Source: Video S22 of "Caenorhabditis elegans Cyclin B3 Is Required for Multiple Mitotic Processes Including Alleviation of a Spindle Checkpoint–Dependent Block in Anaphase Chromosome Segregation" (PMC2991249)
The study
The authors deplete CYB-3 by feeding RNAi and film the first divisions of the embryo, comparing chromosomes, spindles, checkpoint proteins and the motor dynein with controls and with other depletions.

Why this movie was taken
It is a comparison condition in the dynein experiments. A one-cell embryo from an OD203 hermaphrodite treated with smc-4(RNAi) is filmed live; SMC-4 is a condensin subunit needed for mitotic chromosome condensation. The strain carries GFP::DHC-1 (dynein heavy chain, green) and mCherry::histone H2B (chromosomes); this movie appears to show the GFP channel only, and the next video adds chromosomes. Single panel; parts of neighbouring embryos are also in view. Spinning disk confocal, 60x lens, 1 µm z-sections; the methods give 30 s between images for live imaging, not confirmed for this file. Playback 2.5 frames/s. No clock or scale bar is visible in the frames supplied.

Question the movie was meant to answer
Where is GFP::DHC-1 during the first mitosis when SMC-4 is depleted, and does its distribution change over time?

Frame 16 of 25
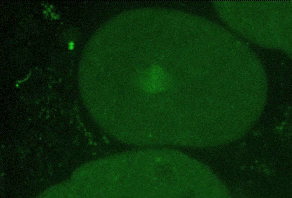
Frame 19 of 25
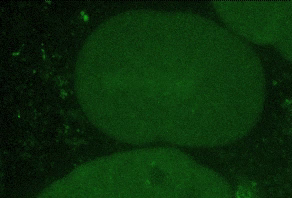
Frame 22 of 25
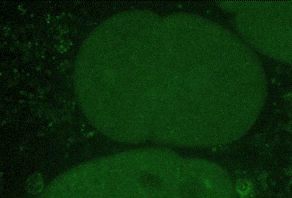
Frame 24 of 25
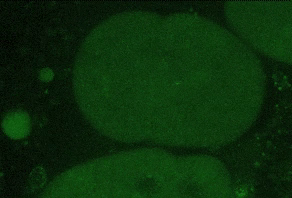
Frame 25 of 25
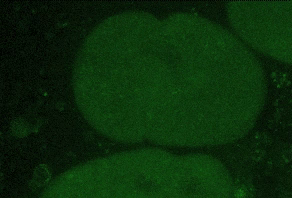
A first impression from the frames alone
Dynein leaves the mitotic apparatus abruptly although the chromatin stays joined. Seen: the compact GFP::DHC-1 mass of frame 17 stretches into a tapered streak along the long axis in frame 18. By frame 19 it is only faint signal with two patches, and by frame 23 it is nearly even. No dynein band remains between the patches, where the companion histone channel places the joined chromatin. Established: dynein normally leaves kinetochores as attachments mature, and condensin loss leaves chromatin bridges. Inference: release follows attachment state or mitotic exit, not completed separation. Failed segregation alone would then not explain persistent dynein in another depletion, which makes this a useful comparison for the CYB-3 question. A focal shift could exaggerate the speed of loss.

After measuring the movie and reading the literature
Dynein leaves bridged chromosomes much as in control
In the one worm embryo filmed with reduced condensin, the motor dynein faded from the dividing chromosomes over about a minute, much as in the one normal embryo measured, although the chromosome masses stayed joined by a bridge.

What could not be tested comes first. There is one smc-4 dynein embryo, one plane, about 30 s between frames and no kinetochore marker. What triggers dynein release is therefore untested.

What is seen, in 1 of 1 smc-4 embryo, is that dynein fades from chromatin while the chromatin stays bridged. The merged video S23 shows the same embryo as S22, so histone can locate chromatin in the GFP-only file. Chromatin dynein relative to lateral cytoplasm is 1.73 in frame 16, then 1.58, 1.38, 1.16 and 1.07 in frames 17-20, and hardly depends on mask threshold. Over frames 19-21 the chromatin becomes a dumbbell and then two masses, with midpoint histone at 0.38-0.54 of peak, against about zero in the control.

Parts of the first description fail. In frame 19 the midzone is not empty: at 1.20 it matches the flanking patches. Nor does dynein leave the whole apparatus at once; spindle excess first rises as the mass stretches and then declines through frame 22.

A focal shift is unlikely to be the main cause. Summed histone does jump between frames 17 and 18, so plane or tilt probably changed, but histone rises as dynein falls, and its edges stay sharp to frame 21. Frames 22 onward are unsafe.

The control behaves alike in 1 of 1 embryo: 1.36, 1.21, 1.08, 0.98 over frames 16-19. One frame after the first elongated frame, 28% of the excess remains in smc-4 and 22% in control. In 1 of 1 cyb-3 embryo the ratio stays near 2 for 20 frames, so retention is detectable. Results against a perfect match: the midpoint residual is higher in smc-4 under this alignment (1.14 and 1.10 against 1.04 and 0.99), also after scaling; aligned on visible chromatin splitting the order is mixed.

The source paper already reports that smc-4 embryos resemble controls, with dynein gone from kinetochores at anaphase, and Figure 5C prints the same stages, with abutting chromatin masses. Figures 3 and 4 show near-normal smc-4 timing and pole separation; Figure S6 has no smc-4 panel. The nearest independent paper, PMC5818066, links reduced kinetochore dynein to anaphase bridges, the reverse direction. What remains new is a number and an explicit mention of the bridge. For this embryo, completed separation is not needed for dynein loss; the result is ordinary and scores low.

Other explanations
1. Focal shift as main cause (about 5%). For: summed histone jumps at f17-18, so plane or tilt changed; single plane. Against: histone sharpness and signal hold through f21, cytoplasm has no step, control falls similarly.
2. Dilution by spindle elongation (a likely contributor at f17-18, share not measured). For: box excess rises 321 to 430 while chromatin ratio falls. Against as sole cause: box excess then falls through f22.
3. Bridged chromatin slightly retains dynein (about 10%). For: aligned on f18/f17, midpoint is 1.14 and 1.10 at two and three frames after onset versus 1.04 and 0.99 in control; scaled to pre-anaphase excess this is about 0.23 and 0.15 versus 0.10 and 0. My earlier statement that scaling removes most of this gap was wrong. Against: aligned on first split (f19/f17) the order is mixed (smc-4 1.20, 1.14, 1.10, 1.04; control 1.31, 1.15, 1.04, 0.99); patch SD is 0.04; one embryo each.
4. Attachment maturation versus anaphase entry as trigger: cannot tell.

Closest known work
PMC2991249 (opened): the source; same embryo, same localisation statement, stages printed in Fig 5C. Left over: only our quantification and naming of the bridge.
PMC5818066 (passages opened): nearest independent paper. NUD-2 loss lowers kinetochore GFP::DHC-1 and gives lagging anaphase chromatin, as RZZ loss does. Same motor and embryo; there bridges follow reduced dynein, here dynein goes while condensin-loss bridges remain.
PMC6303103 (passages opened): RZZ and dynein in attachment; no condensin test in passages read.
PMC3411242 (passages opened): cites this source for impaired dynein-dependent removal of SAC proteins in cyb-3(RNAi); no condensin-dynein test found.

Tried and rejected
Automatic embryo masks merged neighbours or took in polar bodies in the control; those control values were discarded and remeasured in a restricted window, then with three mask thresholds and the axis set from the chromatin. Withdrawn from my first version: an unmeasured 30-50% share for dilution, and the claim that scaling removes the midpoint gap. Six literature searches showed no independent study of dynein release after condensin depletion; the search covers titles and abstracts only.

